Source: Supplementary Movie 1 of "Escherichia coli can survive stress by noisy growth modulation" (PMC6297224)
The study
The authors use single-cell time-lapse microscopy, microfluidics and a stochastic model to study RpoS, the sigma factor that switches on general stress-response genes, and growth in exponentially growing E. coli.

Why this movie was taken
It is a sample of the basic, unstressed recording. Wild-type cells carry a plasmid with GFP under the RpoS-responsive bolA promoter (PbolA-GFP), a proxy for RpoS. Grey is phase contrast; green is GFP, with display ranges chosen for viewing. Cells sit in a row of narrow channels (about 1.4 µm wide, 25 µm long) of the Mother Machine, which open onto a trench carrying fresh medium (standard M9 with glucose and casamino acids, 37 °C). The "mother" is the cell at the channel end farthest from the trench. Single panel; one frame every 10 min, printed clock 0.0 to 23.3 h; no scale bar seen in the first and last frames.

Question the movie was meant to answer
How do the reporter signal and the growth of individual cells behave over many generations in steady conditions, and is there any relation between the two?

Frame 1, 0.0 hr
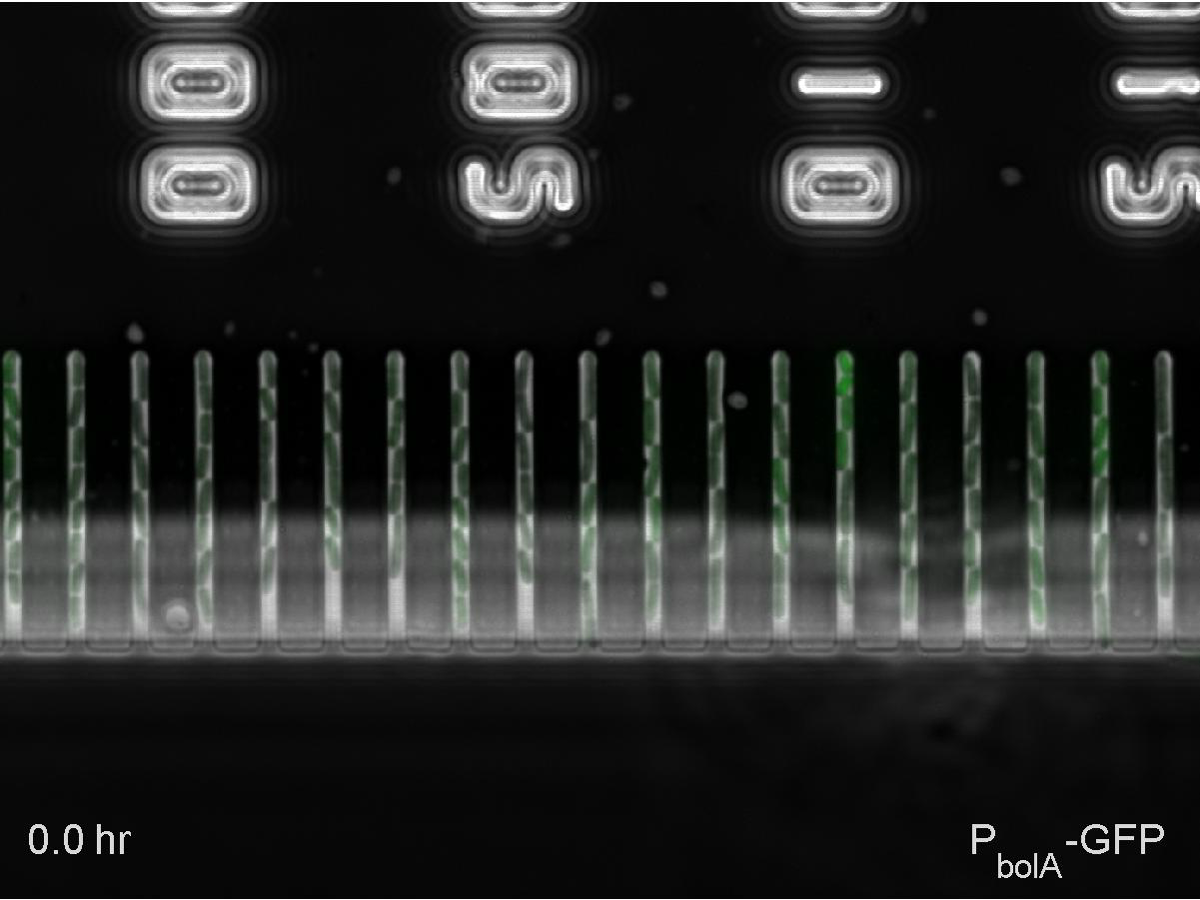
Each channel holds a small family of *E. coli* descended largely from the mother at its closed end. Medium diffuses in from the trench, cells elongate and divide, and growth pushes daughters toward the opening, where the flow carries them away. RpoS competes with the housekeeping sigma factor RpoD for core RNA polymerase. Other work shows that RssB and ClpXP keep RpoS scarce in fast-growing cells by degrading it. The PbolA-GFP signal reports RpoS activity with a lag: GFP must mature and, if stable as usual, is lost mainly by dilution as cells grow. A bright cell could therefore be making more reporter, diluting it more slowly, or carrying more plasmid copies. Following mothers for many generations can show which of GFP and growth changes first.

At the start, the population already differs from cell to cell despite the shared medium. Most cells are rod-shaped and dim, as expected with low RpoS activity, and they nearly fill their channels. In one channel the mother and her nearest neighbours are much brighter than cells closer to the opening, and the two innermost look short. A few other channels hold moderately bright cells. Clustering among probable relatives suggests inherited GFP or a shared recent pulse, but one frame cannot show growth rate or timing.

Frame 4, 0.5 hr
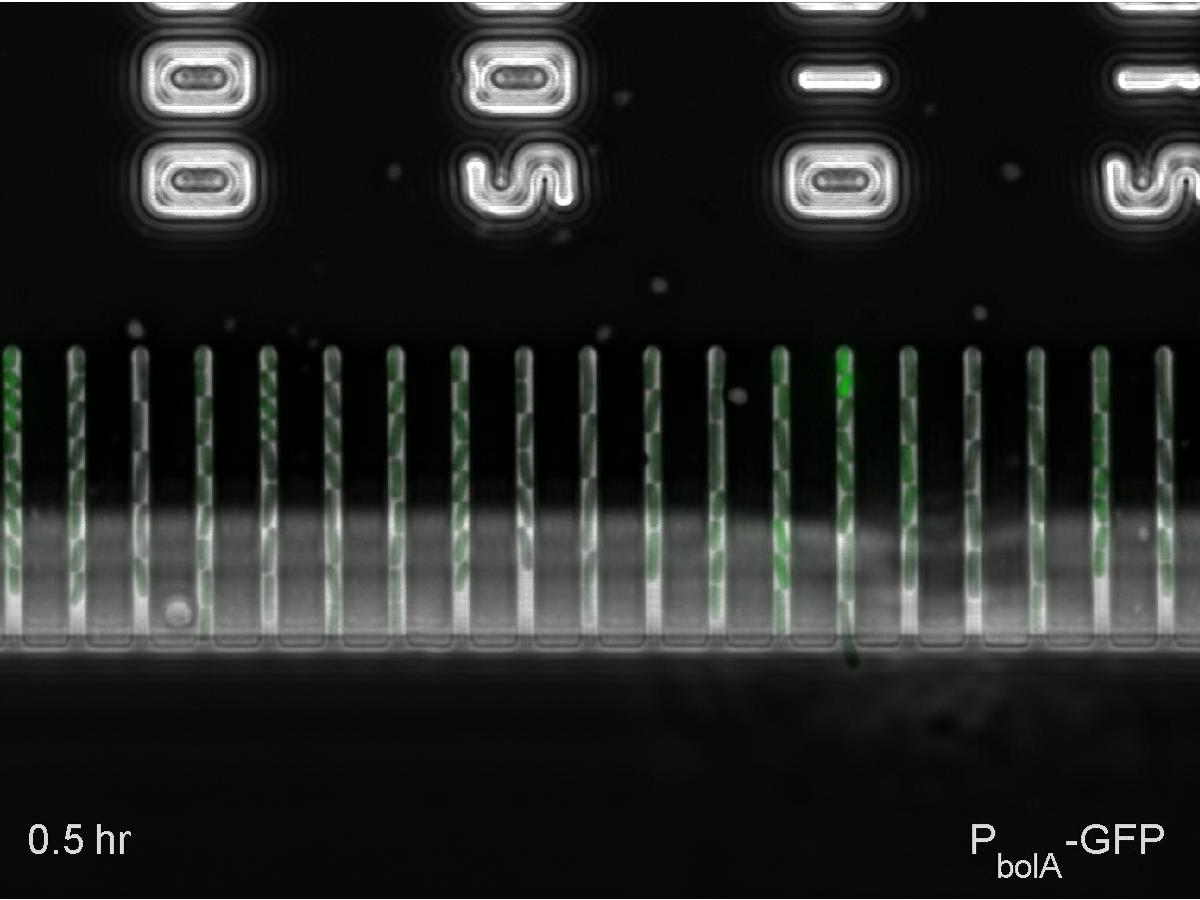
RpoS activity is still rising in the brightest pair while it grows slowly. In the bright channel, the mother and her neighbour lengthen together by only about 15% in half an hour, too short a time for one slow doubling but nearly enough for a whole one in ordinary cells. Both brighten, the neighbour by about half. Slow dilution can preserve stable GFP but cannot raise it, so the pair must be making more reporter or carrying more plasmid. The moderately bright cells just beyond them do the opposite: they elongate, divide, move toward the opening and dim, as expected if GFP is shared into a growing volume faster than it is made. One cell from this family now protrudes into the trench.

High RpoS activity and slow growth therefore coexist here, but this interval cannot order the two. Poor nutrient supply at the closed end seems a weak explanation, since mothers at the same depth elsewhere grow and divide. In two other channels, several inner cells are now short after near-synchronous divisions, so short length alone does not mean slow growth. Other bright families are shifting outward, pushed by growth behind them.

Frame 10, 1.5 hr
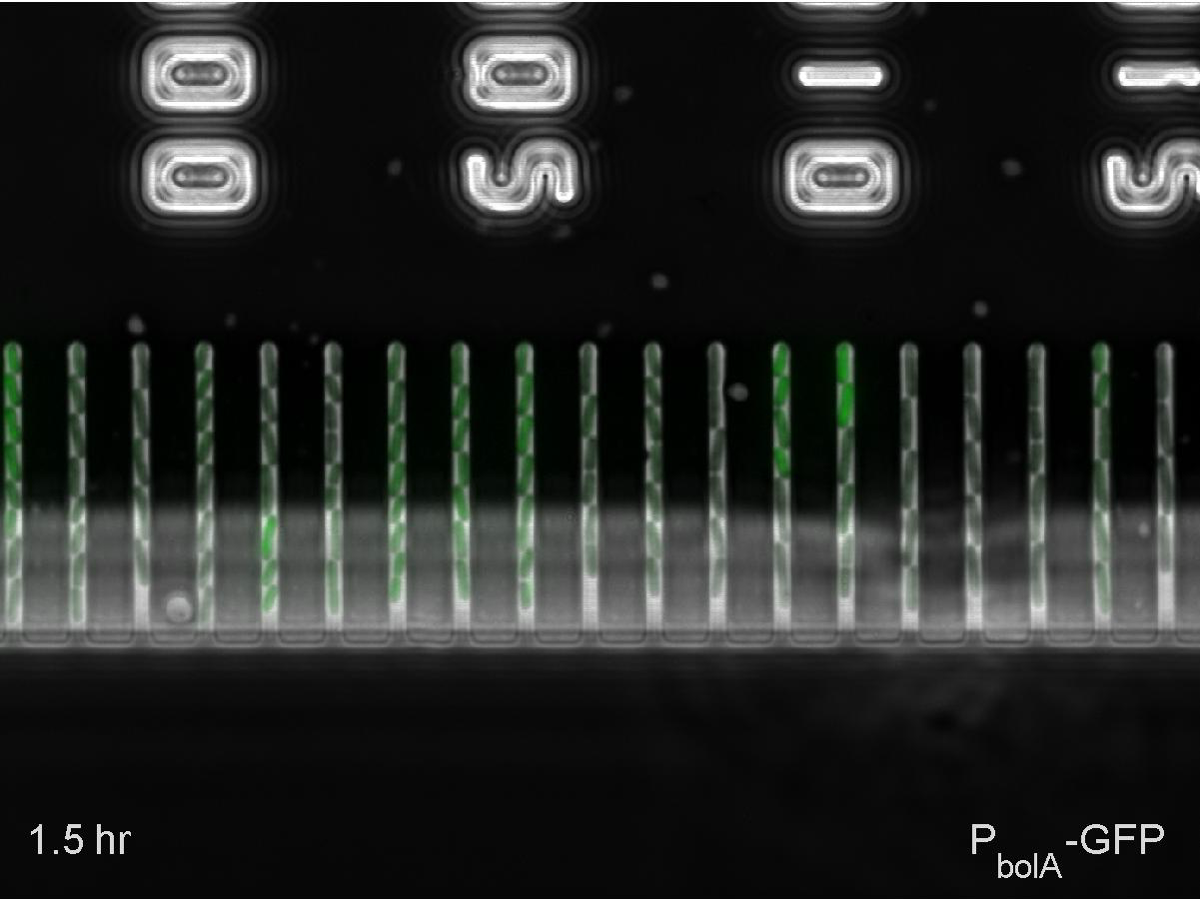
RpoS activity appears to be switching on in some families as others lose their reporter. In one channel with short inner cells at 0.5 h, a mid-channel cell brightens over about half an hour while dimmer relatives grow behind it and push it toward the opening; its outer neighbours brighten too. Slower dilution cannot raise stable GFP without synthesis, so production has probably increased, though a gain in plasmid copies remains possible. The dimmer mother in the same channel argues against a cue shared by the whole channel. Elsewhere, a dim family brightens more evenly, including its mother, as if related cells shared an upstream change.

The slow bright pair has not arrested and is speeding up. Its cells lengthen together by about 60% over the hour, much of it in the last 20 min, while many neighbours have divided. Synthesis still offsets most of this growth: the mother keeps her GFP, and the neighbour brightens until about 1 h before starting to fade. In contrast, another bright family has been pushed into the trench, leaving dim relatives. High reporter thus looks transient and heterogeneous, but its timing relative to growth remains unresolved.

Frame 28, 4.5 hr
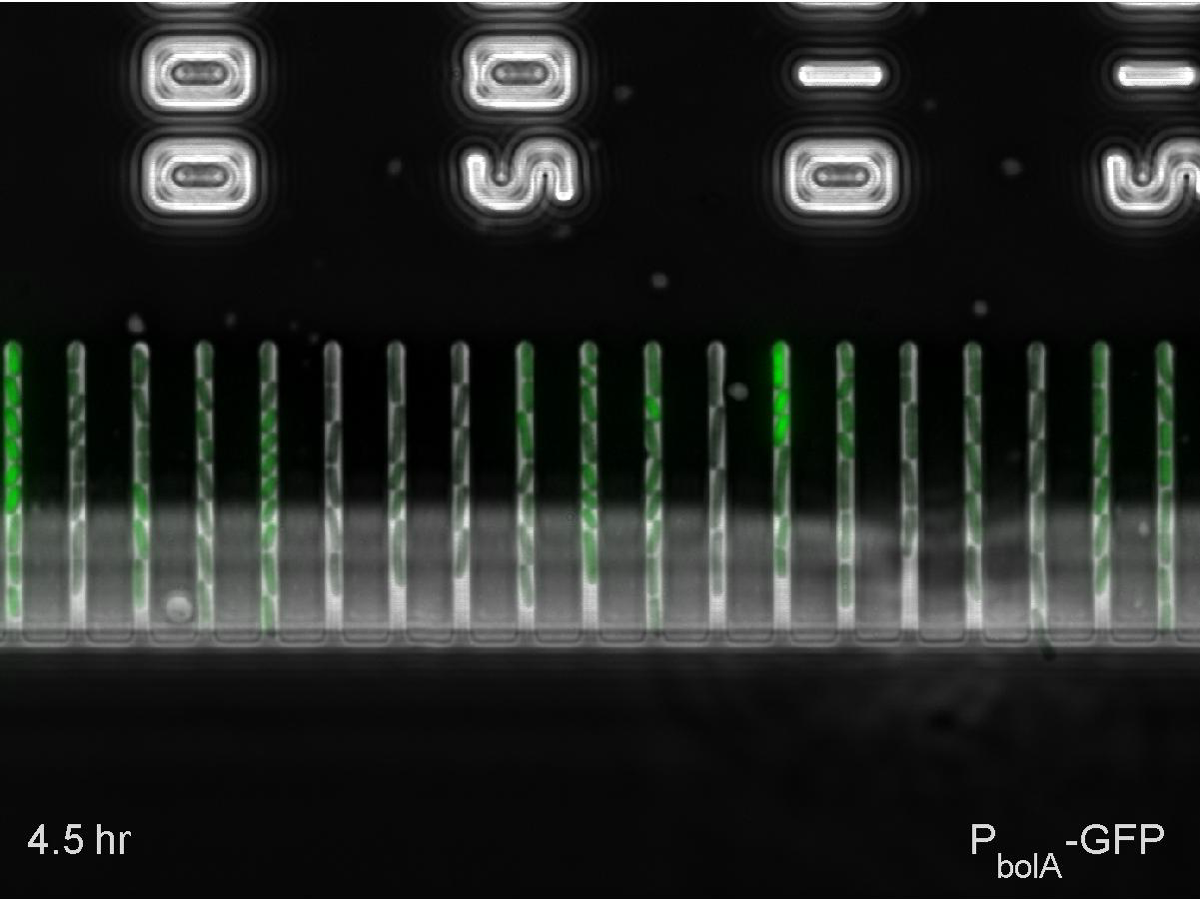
RpoS activity comes and goes in separate families while the medium stays the same. The slow bright pair recovers: its cells resume growth, divide and send descendants toward the opening, diluting their GFP until the channel is mostly dim by about 3 h.

Next door, the mother follows the opposite course. Her signal roughly doubles by 4 h, and she and her nearest relatives become the brightest cells in view. Synthesis must have increased, because the family never stops growing: its innermost pair still lengthens by about a quarter from 3.5 to 4 h. That is slow, though, a doubling in roughly 1.5 h against about 35 min in dim cells, and it was already this slow near 1.5 h, when the signal was half as strong. Slow growth and rising RpoS activity therefore develop together, and this family does not show which leads.

The family at the edge of view brightens gradually throughout while growing even more slowly. Another brightens around 2 h, but growth, with a doubling in about an hour, carries its brightest members outward within half an hour, so weaker pulses need not stop growth. Pulses thus vary in strength and duration, probably through internal fluctuations, with plasmid copy number still a possible contributor.

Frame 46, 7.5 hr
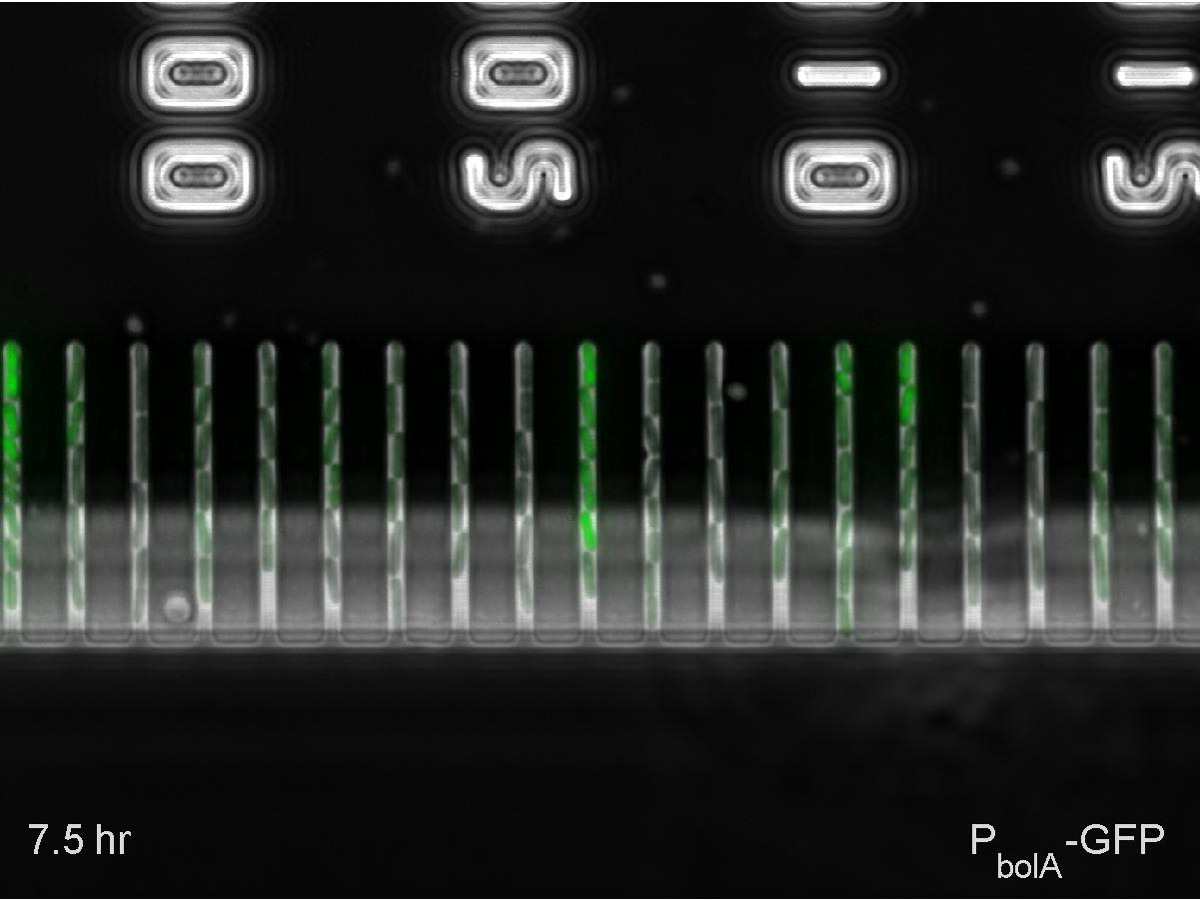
Reporter pulses end and begin independently in neighbouring lineages, again in unchanged medium. The family that was brightest at 4.5 h resumes faster growth: its bright block roughly doubles in length by 5.5 h, and descendants spread toward the opening. The mother remains fairly bright until about 6 h, then the family dims by 7 h. Synthesis probably continued at first, then fell enough for dilution to win.

Three channels away, a family that was already moderately bright keeps brightening, mother included, while its bright cells move outward. It doubles only about every 75 min, half the pace of dim cells, so production outpaces dilution during slowed but continuing growth.

Elsewhere, a dim family switches on from about 5.5 h and slows as it brightens, its innermost cells going from a doubling in under an hour to about two hours; by 7.5 h its signal is concentrated in those cells. The family at the edge of view stays bright throughout and grows slowest of all, which implies sustained synthesis or higher plasmid copy number as well as weak dilution. High reporter thus accompanies slower growth in each case, but to very different degrees.

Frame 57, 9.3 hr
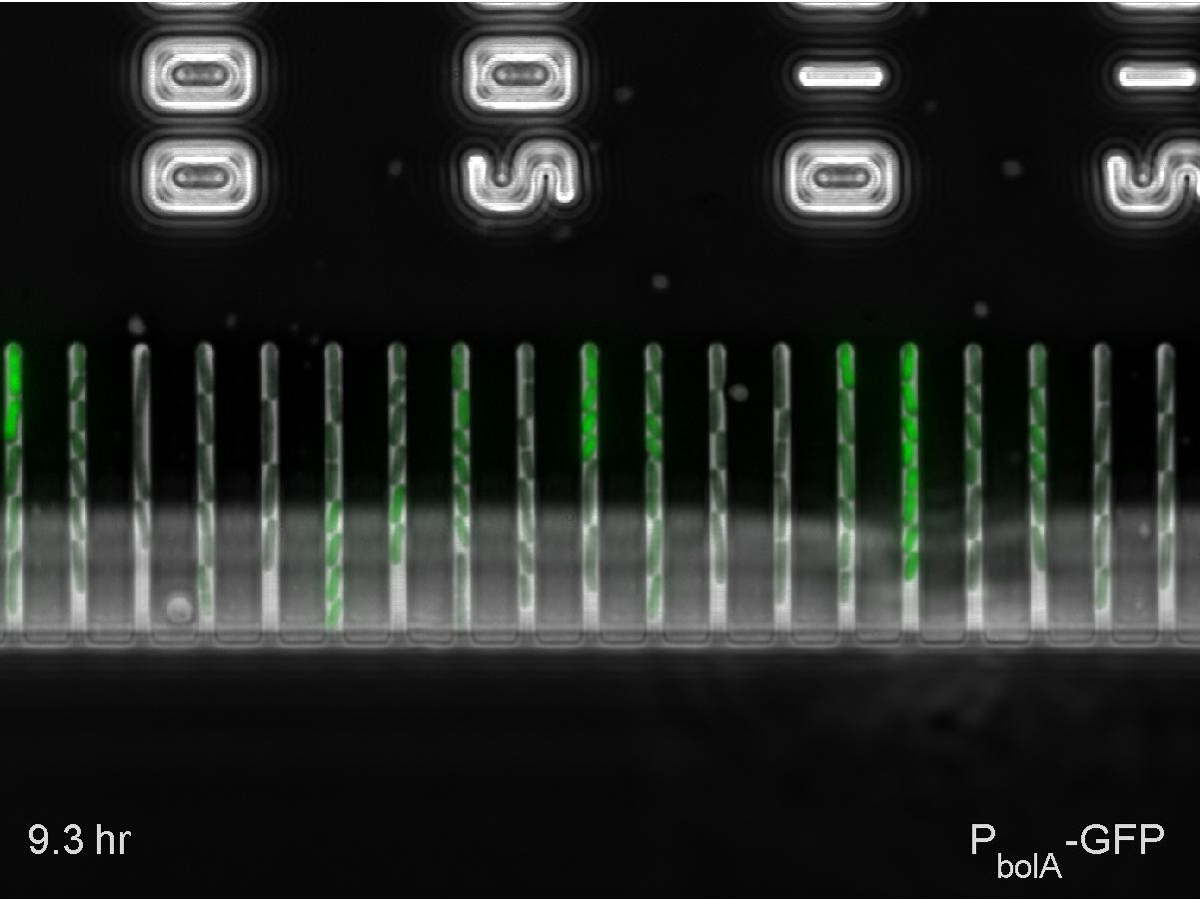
Strong RpoS activity now spreads through one lineage by growth and inheritance. The family that switched on and was spreading little by 7.5 h expands its bright block slowly at first, then faster after about 8.5 h. By 9.3 h the block is two and a half to three times its 7.5 h length and nearly all its cells remain bright, so synthesis must have continued well past the slow phase. Even this spread is about half the pace of dim cells, and the innermost pair doubles only about every two hours. One channel over, a mother brightens by nearly half while lengthening by about half in 1.8 h, so slow growth and rising RpoS activity appear together there too.

The family that brightened three channels from the earlier pulse narrows to its innermost cells as outer relatives dim or leave; that bright group then lengthens and divides after 8.7 h. The edge family's outer members also fade while its inner cells stay bright, so uniformly high plasmid copy number explains it less well.

Elsewhere, a moderate pulse is pushed toward the opening by dimmer relatives. One dim mother elongates to about 12 µm without dividing, so fast growth at low RpoS activity can continue when division is delayed.

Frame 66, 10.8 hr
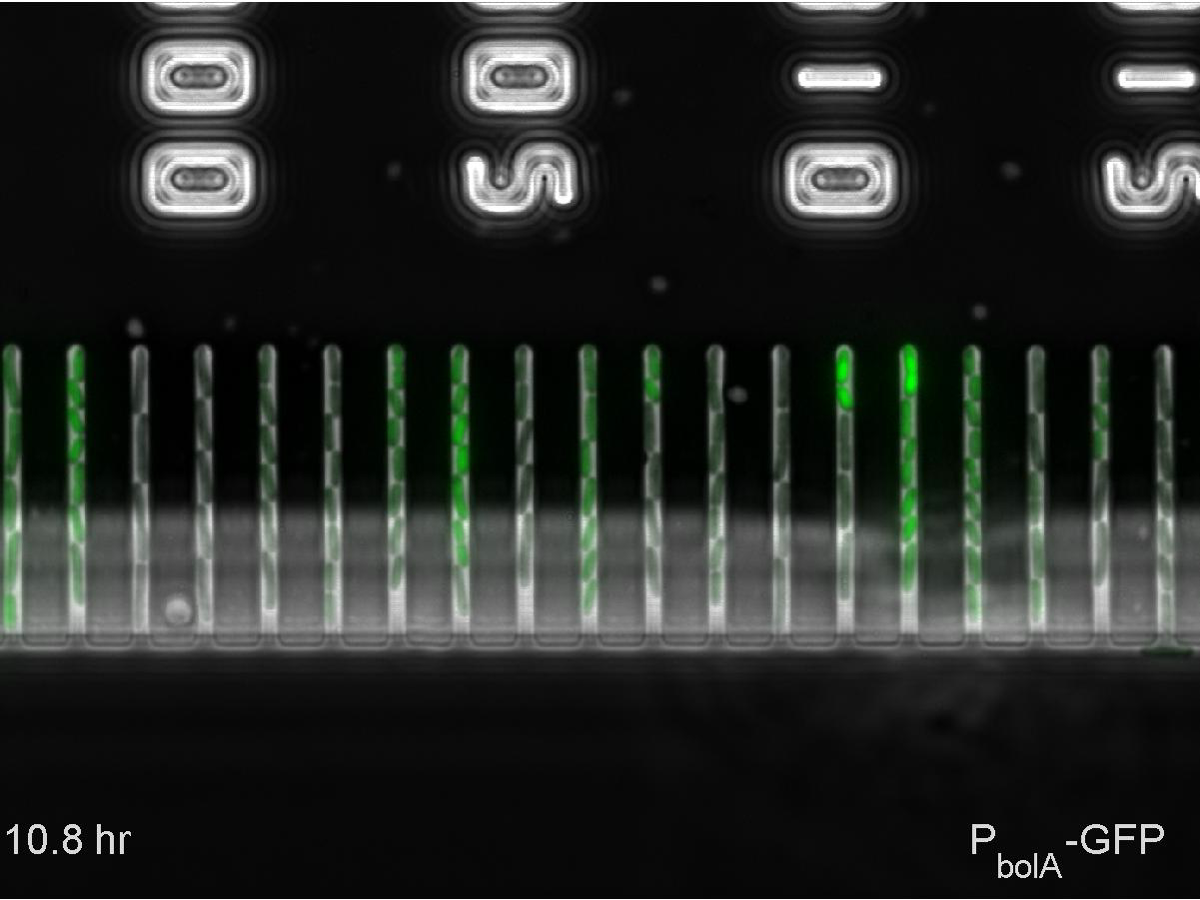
Two neighbouring lineages now sustain strong RpoS activity in their innermost cells, while relatives in the same channels dilute it. In the channel beside the long bright lineage, the mother divides by about 9.7 h, and her signal keeps climbing in a short inner pair that lengthens by only about 40% in 1.5 h. Both brightness and length increase, so slow dilution alone cannot explain the rise. Growth is already slow while the signal is still climbing, so this case does not show that high RpoS came first. In the long bright lineage, the innermost cells brighten again from about 10 h as their outer descendants fade, probably a renewed pulse.

The edge family now exits its long slow state: its growth roughly doubles in rate between about 9 and 10.3 h, and its GFP falls by about two thirds by 10.8 h, which argues against stable high plasmid copy number. The family bright three channels from the first pulses also grows outward, and its mother dims by 10.3 h. Other families brighten while growing at a reduced pace. The dim elongated mother divides by about 9.8 h; all but two inner cells are lost by 10.0 h, and their descendants refill the channel by 10.8 h, doubling in roughly 35 min at low RpoS activity.

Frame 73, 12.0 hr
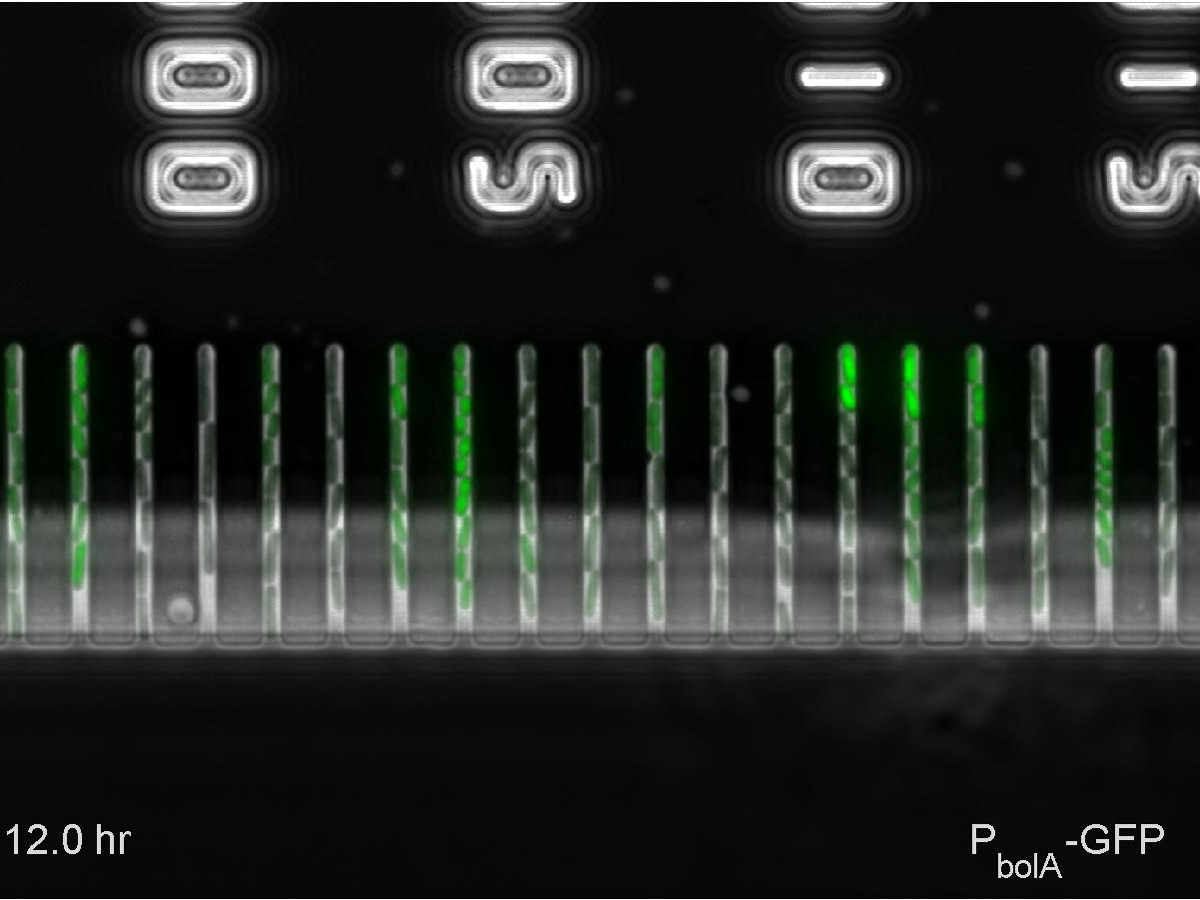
Growth has nearly stopped in one very bright pair, while its dim relatives keep dividing. The short inner pair whose signal was climbing brightens by a further fifth or so but lengthens by only a few percent in over an hour. Just beyond it, dim, long cells grow and divide, and the family reaches the opening. Relatives in one channel share medium and recent ancestry, so the difference is probably internal. The stall follows much of the rise here, which fits strong RpoS activity deepening an existing slowdown but does not prove it. With so little dilution, modest synthesis is enough to raise GFP.

In the neighbouring lineage, the inner cells are about as bright yet lengthen by roughly half, so equal reporter does not mean equal growth. One channel farther on, an inner block lengthens by 60-80% while its signal rises steeply, so synthesis clearly exceeds dilution. In another family, two moderately bright inner cells nearly double in length without dimming. A long mid-channel block several channels away stays bright while its inner cells grow slowly, a sustained rather than a passing pulse. Elsewhere, a moderate family dims throughout its channel, as if its pulse has ended.

